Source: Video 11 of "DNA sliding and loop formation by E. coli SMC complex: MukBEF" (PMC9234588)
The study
The author uses single-molecule TIRF microscopy with purified proteins, no cells, to ask how MukBEF, a chromosome-organising complex of E. coli, acts on DNA. Either DNA or MukB is fixed to a glass surface.

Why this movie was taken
It belongs to the tests of MukB-EQ, a mutant that can bind ATP but cannot hydrolyse it. A 48.5 kbp lambda DNA molecule is held by both ends on a PEG-coated coverslip. According to the methods, 10 nM Cy5-labelled MukB-EQ, 10 nM MukF, 20 nM MukE and 1 mM ATP-Mg were introduced, then MukE, MukF and ATP-Mg were flowed in from the perpendicular direction. The applied force is given as about 1 pN. DNA is stained with Sytox orange. The movie is one greyscale panel, most likely the DNA channel, but no label confirms this. Camera pixels are 96 nm in the sample; whether the file was rescaled is not stated. No clock or scale bar is seen in the frames checked, and the frame interval is not given.

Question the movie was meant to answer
How is the DNA arranged between its two tethered ends, and does its shape or brightness distribution change over time, including under flow?

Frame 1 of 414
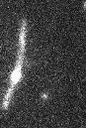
MukBEF is E. coli's SMC complex: two MukB arms join at a hinge and end in ATPase heads, while the kleisin MukF bridges the heads and recruits MukE. In related SMC complexes, ATP binding brings the heads together and hydrolysis separates them, a cycle that can drive loop extrusion. MukB-EQ binds ATP but cannot hydrolyse it, so its heads should tend to stay engaged. The experiment therefore asks whether ATP binding alone lets the complex gather and hold DNA, and whether sideways flow can draw a loop out of the gathered DNA.

Here a single lambda DNA spans its two anchors, and its mass is already unevenly distributed. Assuming this is the Sytox channel, a compact, saturated cluster about a third of the way from the lower anchor holds far more DNA per length than the dimmer, blurred arms, whose breadth probably reflects thermal motion of slack DNA. The two arms meet at a slight angle at the cluster, but no clear loop projects sideways. MukB-EQ probably holds this cluster together, though the protein is not seen, and tangled DNA, a second molecule or a surface attachment remains possible. Saturation hides how much DNA it contains. One frame cannot show whether it is growing, moving or fixed.

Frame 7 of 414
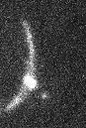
The DNA is now being pushed sideways as a whole, probably because the perpendicular flow has begun or strengthened. For several frames the molecule only swayed around its starting line. Then, within one frame step, both arms bowed the same way and the cluster moved to the apex of the bend, while the two ends and a nearby surface spot stayed essentially in place, ruling out stage drift. The cluster is therefore not firmly stuck to the glass, which weakens the earlier surface-attachment explanation.

The compact DNA probably feels drag and pulls on both arms, sharpening the angle between them. Their combined path is roughly a tenth longer, which could come from stretching slack DNA or from a little DNA leaving the cluster; saturation hides which. The cluster remains compact, and no distinct loop streams from it. That fits DNA held together by ATP-bound MukB-EQ, but a tangle would look the same, and one displaced frame cannot exclude a large thermal swing.

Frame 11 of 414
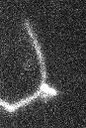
Flow is now drawing out the DNA cluster itself as well as pushing the molecule sideways. The displacement has lasted and grown over four frames, so a brief thermal swing is now unlikely. The upper arm stays held at its far end but is narrower and roughly a fifth longer, as expected if drag pulls out its slack, perhaps with some DNA leaving the cluster.

The round cluster first became a wedge, then extended a thick lobe downstream, so part of its DNA can yield while the rest stays gathered where the arms meet. This could be a loop starting to emerge with its base held by ATP-bound MukB-EQ, or a loosening tangle; no two strands are resolved. The nearby surface spot stays in place as the cluster reaches it, so it does not account for the lobe.

A second DNA enters beside the lower end. When it first appears, one frame step after the bowing began, a dark gap still separates it from the arm, which ends at its old anchor point. It then slides over that point and seems to join the arm in a sharp bend. It is therefore most likely a neighbouring tethered molecule bowed into view by the same flow, and the lower anchor still holds.

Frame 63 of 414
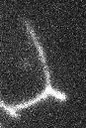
The DNA has settled into a three-way junction under flow, with part of the former cluster drawn out as a short, thick branch between the two arms. The branch lengthens, draws back, then lengthens again, ending about a third longer than before, so this looks like slack DNA responding to drag and recoil rather than steady growth. Loop extrusion driven by ATP hydrolysis is not expected from MukB-EQ anyway.

The branch is brighter and thicker than either arm, as expected if two or more strands run side by side, but no open loop is resolved. The three parts keep meeting at one place while the junction creeps downstream by less than the cluster's width, so something holds the base: probably ATP-bound MukB-EQ, though a knot could too.

The strand overlying the lower end, probably the neighbouring DNA, now ends in a blunt spur that points the same way as the branch. Over this interval the spur broadly advances and retreats in step with the branch. Two molecules responding together point to a shared cause, most simply changes in flow strength, rather than a protein acting on one of them.

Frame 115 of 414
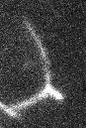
The junction has reached a near-steady state: drag keeps pulling the DNA branch downstream, but the branch neither pays out into the arms nor lengthens lastingly. Its tip swings and its length flickers, yet it ends about as long as it began, and its base stays where the arms meet. Tension in the arms should pull DNA out of an unsecured loop and shorten it, so this persistence supports a base that resists slipping. ATP-bound MukB-EQ could probably provide that hold without hydrolysis, although a tight knot would also persist, and no open loop is resolved.

The spur at the lower end also persists while changing shape. A neighbouring tethered DNA would do this for as long as flow kept it bowed over the anchor, so persistence does not make it part of this molecule. The lower arm remains brighter than the upper one, which may mean more DNA per length, perhaps two strands side by side or less stretched DNA. The upper arm could also look dimmer if it lies farther from the glass in TIRF, so brightness alone cannot establish a second strand.

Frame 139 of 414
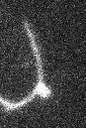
The DNA is now recoiling, probably because the sideways flow has weakened. The junction held its flow-stretched form through most of this interval. Then, within the last four frames, the branch collapsed into a compact cluster, the junction moved back upstream, and the spur at the lower end shrank away, leaving a rounder bend. Relaxation of all these parts together, including what is probably a separate neighbouring DNA, points to a loss of drag rather than a protein releasing DNA at one site. With less drag, entropic elasticity lets the stretched DNA coil up again. The upper arm is about a tenth shorter and slightly brighter, as expected if its DNA is less stretched.

The branch was therefore flexible DNA kept extended by flow. Its DNA appears to have stayed gathered at the junction instead of slipping into the arms, although saturation prevents measuring any loss. That fits a base held by ATP-bound MukB-EQ, but a knot would recoil similarly. Shortly before the recoil the lower arm and the overlying strand are briefly separated by a dim gap, so the rounder bend is probably their overlap, not one continuous DNA.

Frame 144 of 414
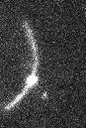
The DNA keeps recoiling upstream as drag falls, quickly over the first two frame steps and then more slowly, as expected when stretched DNA relaxes toward a new force balance. The cluster ends compact and in line with the two arms, though both still bow downstream, so some flow or slack probably remains. Its outline changes from frame to frame and one short prong appears and vanishes, which suggests loose DNA moving around a held base. The upper arm is about a tenth shorter, but saturation hides whether any DNA entered the cluster.

The small spot uncovered behind the cluster probably is the earlier surface spot, not shed DNA.

The strand that overlay the lower end disappears from view within one frame step, and the lower arm is left ending at the same place as before flow began. An anchored end with a separate neighbour springing back upstream explains this simply; DNA of the same molecule leaving the TIRF layer is a less likely alternative. ATP-bound MukB-EQ or a knot could still hold the cluster.

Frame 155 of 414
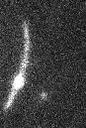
The DNA is now pulling back close to the straight line between its ends, as expected once sideways drag has nearly gone. The cluster first wandered back and forth, then moved sharply upstream in the last few frames, removing roughly two thirds of its sideways displacement. This uneven course suggests Brownian motion of slack DNA on top of weak or variable flow, so the final position could partly be a thermal swing.

The lower arm is about a fifth shorter while the upper arm hardly changes, so recoil or transfer of DNA into the cluster could explain the shortening; saturation hides which. The cluster changes from round to elongated along the arms, and a small downstream bulge appears and vanishes, consistent with mobile DNA around a held base. It neither disperses nor leaves a second cluster, which fits ATP-bound MukB-EQ holding the DNA, or a knot.

The lower end stays fixed throughout, as an anchor should, and the neighbouring strand does not return.

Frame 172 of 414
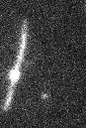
The DNA is now fluctuating about a nearly unloaded shape rather than steadily recoiling. The cluster first swings back downstream, wanders, and only in the last few frames moves upstream to almost reach the line between the ends. That reversal confirms that its earlier approach was partly a thermal swing or a variation in residual flow. The upper arm still bows slightly, so some slack or weak flow remains.

The cluster has also shifted toward the upper end: the lower arm is about a sixth longer and the upper about a tenth shorter, leaving their combined path nearly unchanged. Most of the lower arm's gain came early and then held, so its previous shortening was probably a brief fluctuation, not lasting DNA uptake. Slack redistributing between the arms, or the cluster sliding along the DNA, could explain the shift.

The cluster bulges downstream, then becomes compact again without obvious loss or growth, although saturation limits that judgement. Its persistence still fits loose DNA held by ATP-bound MukB-EQ, or a knot.

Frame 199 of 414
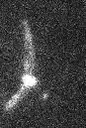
The DNA is being swept downstream again, after an interval of mostly thermal swaying. The cluster first swings a short way downstream, returns near the line between the ends and stays there. In the last frame step it then jumps well off that line, by more than its own width, and bends both arms, while both ends and the surface spot stay put. Renewed flow is the likely cause: the jump is as sudden as the first flow response and several times larger than the swaying that preceded it, so a thermal swing is unlikely though not excluded by one frame.

The upper arm is slightly longer while the lower barely changes, so slack could supply much of the movement without the cluster losing DNA. The upper arm is broad and dim, and near the cluster looks split into two faint strands. DNA moving during the exposure could cause this, as could a loose loop or second strand. The cluster broadens downstream without forming a branch, so the DNA remains gathered, as expected from a hold by ATP-bound MukB-EQ or from a knot.

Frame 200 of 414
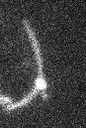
Drag is now displacing the DNA strongly again, so the previous frame probably caught the start of renewed flow rather than a thermal swing. In one frame step the cluster moves downstream by about its own width, while the upper end and the surface spot stay put. The upper arm becomes a smooth, narrow bow roughly a tenth longer, as expected for slack DNA pulled taut. Its two faint strands are gone, so they were more likely motion blur than a stable second strand.

The strand beside the lower end reappears in the same step, coming in from upstream out of view. Because it comes and goes with flow and the lower arm ends in the same place with or without it, it is most likely a neighbouring DNA, tethered out of view and bowed over this molecule's anchor. A free tail of this molecule would stream downstream instead.

The cluster is compact, without a branch; the faint signal beside it overlaps the surface spot. Its DNA has moved as a unit so far, consistent with ATP-bound MukB-EQ or a knot.

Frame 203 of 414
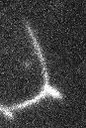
Renewed drag is unpacking the DNA cluster into the same three-way junction as in the first flow episode. The cluster was first carried downstream as a compact body; it then becomes a wedge, a blunt lobe and finally a thick branch about one and a half times the former cluster's width, while its base moves only slightly. Its peak brightness falls a little as the DNA spreads out. Unpacking on this scale needs no motor activity: flow is simply extending slack DNA, as it did before.

The recurrence matters more than the shape. The DNA collapsed without flow, yet again extends from one site, and both arms regain nearly the lengths they had early in the first episode, so the hold probably survived relaxation. ATP-bound MukB-EQ could provide such a lasting clamp, though a knot would also persist.

The lower arm straightens and lengthens by roughly a tenth, perhaps by taking up slack or some cluster DNA. The neighbouring strand slides farther over the lower end and again shows a spur parallel to the branch, so the apparent bend shifts because the two DNAs overlap differently.

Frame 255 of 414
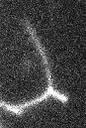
The gathered site holds under a second long spell of drag, but the branch does not simply level off. After staying short at first, it lengthens over the later part of the interval and ends about a third longer and slimmer. Both arms lengthen slightly too, by roughly a tenth or less, and the three-way junction creeps downstream. If the branch were growing by reeling DNA in, the arms should shorten, so stronger drag pulling slack out of every part is the better explanation. DNA is not visibly paying out of the branch into the arms. This strengthens the case for a slip-resistant base, probably clamped by ATP-bound MukB-EQ, although a tight knot would do the same.

The neighbouring strand's spur also extends farther downstream over the interval before blunting into a corner late on, again as expected if flow strength is changing for both molecules. Its movement shifts the apparent lower bend, so the bend does not show that this molecule's anchor moves. Faint signal beside the lower arm near the junction lies where the surface spot sits, so it need not be a loose strand, and no open loop is resolved.

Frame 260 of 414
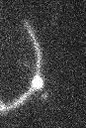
The DNA is recoiling for a second time, most likely because the sideways flow has weakened again. The branch shortens and thickens step by step until it merges into a round, compact cluster. Its free tip retreats faster than its base, as expected for flexible DNA that only drag was keeping extended. The junction and the neighbouring strand over the lower end also move upstream over the same few frames, so loss of drag explains this better than local release by the protein.

The upper arm is about a fifth shorter but narrower and still bowed downstream, so some flow probably remains. The lower arm is also about a fifth shorter when measured to its anchor; it had seemed unchanged only relative to the bend, which moves with the neighbour. The surface spot reappears behind the cluster, so it need not be shed DNA.

The DNA has now unpacked and collapsed twice at one site between the same arms. This reversibility fits a lasting clamp by ATP-bound MukB-EQ without hydrolysis, although a knot would behave alike and saturation hides any DNA exchange.

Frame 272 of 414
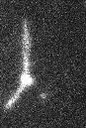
The DNA keeps relaxing as drag fades, but not smoothly. The cluster first swings back downstream over the surface spot, then returns, wavers, and moves steadily upstream over the last several frames, as expected for slack DNA under weak, variable flow plus thermal motion. The upper arm loses its bow, shortens by roughly a tenth and broadens at mid-length, probably because lower tension allows larger sideways fluctuations. The cluster switches between round and wedge-shaped without regrowing a branch or dispersing, consistent with loose DNA around a base held by ATP-bound MukB-EQ, or a knot.

The strand beside the lower end again leaves view, first separating from the arm by a clear gap, while the arm's end stays almost fixed. This favours an anchor there and a separate neighbour that bows into view only under flow. A dim or out-of-focus connection remains possible.

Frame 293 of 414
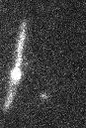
The DNA has relaxed almost to the straight line between its ends, as expected when little drag remains. The cluster first swings further downstream, returns, holds partway, swings back briefly, then moves upstream in the last few frames. That course fits weak, variable flow plus thermal motion, and removes roughly three quarters of the sideways displacement.

The cluster also drifts toward the upper end: the upper arm is about a tenth shorter while the lower is slightly longer. Lost bow and redistributed slack could explain this without DNA uptake. The lower arm is now broader and dimmer, no longer clearly brighter than the upper, so its earlier brightness probably reflected motion or height in TIRF rather than a stable second strand.

The cluster changes from wedge to spindle to oval along the arms, without dispersing, again as expected for mobile DNA held by ATP-bound MukB-EQ, or a knot. The lower end barely moves and nothing reappears beyond it, supporting an anchor there.

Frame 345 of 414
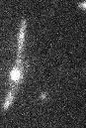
The DNA is now near its resting state, moving mainly by thermal fluctuation, with perhaps a little residual flow. The cluster wanders downstream, swings upstream to reach the line between the ends, then drifts partly back, while both ends and the surface spot stay put. It also bulges upstream for a time, unlike the flow-driven branch, which always pointed downstream. This is what loose DNA should do when drag no longer sets its direction.

The cluster looks larger midway and smaller again at the end, but the arms show no lasting matching change in length. Reshaping or height in TIRF can explain this without DNA uptake or loss. The dimmer stretches of arm beside it come and go, so they are probably motion or height too, not breaks.

The cluster neither disperses nor steadily compacts, consistent with a lasting hold by ATP-bound MukB-EQ without hydrolysis, or with a knot. A bright body repeatedly enters from the downstream side, probably part of a neighbouring DNA also fluctuating, though its tether is unseen.

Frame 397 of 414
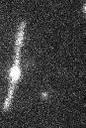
The DNA is still fluctuating about its resting shape, now with little sign of sideways drag. The cluster starts slightly downstream, crosses to the upstream side of the line between the ends, then returns to nearly its starting place, while both ends and the surface spot stay put. Midway, it bulges upstream for at least two sampled frames, with the arms joining nearer its downstream side, before becoming an oval along the arms. Loose DNA swinging around a held base could do this; weak backflow is an alternative.

The dim stretch of lower arm beside the cluster is soon bright again, supporting motion or height in TIRF rather than a break. The cluster looks somewhat larger at the end, but neither arm shortens appreciably, so reshaping is likelier than DNA uptake, within the limits of saturation.

The gathered DNA thus persists without dispersing or steadily compacting, as expected if ATP-bound MukB-EQ clamps it without motor activity, though a knot remains possible.

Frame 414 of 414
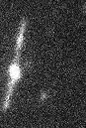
The DNA is still fluctuating thermally about its resting shape, with no renewed drag by the end of the movie. The cluster swings upstream by about half its width, comes back, makes a smaller upstream swing and finishes almost where it began, while both ends and the surface spot stay put. It is briefly broad across the arms and otherwise oval or lozenge-shaped, so the loose DNA keeps rearranging without a lasting gain or loss in the arms. The upper arm dims beside the cluster, brightens, then dims again, which fits motion or height in TIRF rather than a break.

A very faint haze downstream of the cluster stays in place as the cluster moves, so it is probably surface or out-of-focus signal, not a loop.

The gathered DNA has therefore survived two flow extensions and recoils without sustained growth. This fits ATP-bound MukB-EQ clamping DNA without hydrolysis, but with the protein unseen and no open loop resolved, a knot is not excluded.

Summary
MukBEF is an SMC complex whose MukB heads engage on binding ATP. MukB-EQ cannot hydrolyse ATP, so its heads tend to stay engaged and could clamp DNA without a motor cycle. At frame 1 the DNA already carries a saturated cluster, a little over a third of the way up from its lower end. Sideways drag, inferred from the motion, bowed the molecule from frame 7 and began drawing the cluster into a thick branch by frames 10–11. The branch fluctuated, then held nearly steady from about frame 61 until it recoiled at 137–139. The DNA then relaxed toward its starting line (frames 144–172). Drag returned at frame 199; the branch re-formed by 203, lengthened by about a third by 250–255 as both arms also lengthened slightly, then collapsed by 260. From about 293 to 414 the DNA mainly fluctuated thermally. The arms kept meeting at the gathered DNA throughout. ATP-bound MukB-EQ probably holds it, but the protein is unseen and a knot would behave similarly. Frame interval is unknown, so no rates follow.

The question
The movie answers this partly. It clearly shows that DNA is unevenly distributed: one bright cluster joins two dimmer arms (frames 1, 414). Shape changes strongly and reversibly under apparent flow, from a near-straight line to a bowed three-way junction with a downstream branch (frames 63, 115, 203, 255), then back to a compact cluster (139, 260, 272). Brightness shifts as the cluster spreads and re-gathers, but the resting cluster shows no gain over the movie: it dims by about 5%, as the upper arm does, so bleaching may explain it. Saturation hides smaller exchanges. No open loop is resolved, so the branch could be a loop or tangled DNA. Both ends most likely stay anchored. The extra strand at the lower end during flow is probably a neighbouring DNA, because a gap separates it from the arm as it arrives and leaves (frames 8, 264).

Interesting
First, the cluster unpacks and collapses twice at one site between the same arms. This could mean that a lasting clamp holds flexible DNA. I am confident of the reversibility, much less of the clamp. In a structure of MukBEF from a related bacterium carrying the same mutation, made with ATP and the unloader MatP, one DNA is clamped at the heads and a second threads the ring; yet in cells, DNA entrapment was not detected with this mutant [PMC8669397]. Imaging Cy5-MukB-EQ together with DNA, with no-ATP and no-protein controls and a high-salt wash, would separate clamp from knot.

Second, the neighbour's spur and the branch lengthen together early in the first flow episode and again late in the second. A shared cause, flow strength, is the simplest reading, with moderate confidence; the two do not track each other once the first plateau is reached. Recording flow rate and a wider field would test this.

Third, the cluster's average resting position after the second flow episode lies about 2% of the span nearer the upper end than before it. It could have slid slightly along the DNA, or slack could have moved between the arms; confidence is low, since the shift is no larger than the thermal scatter of single frames. Sequence-specific marks on the DNA and unsaturated imaging of many molecules would test this.

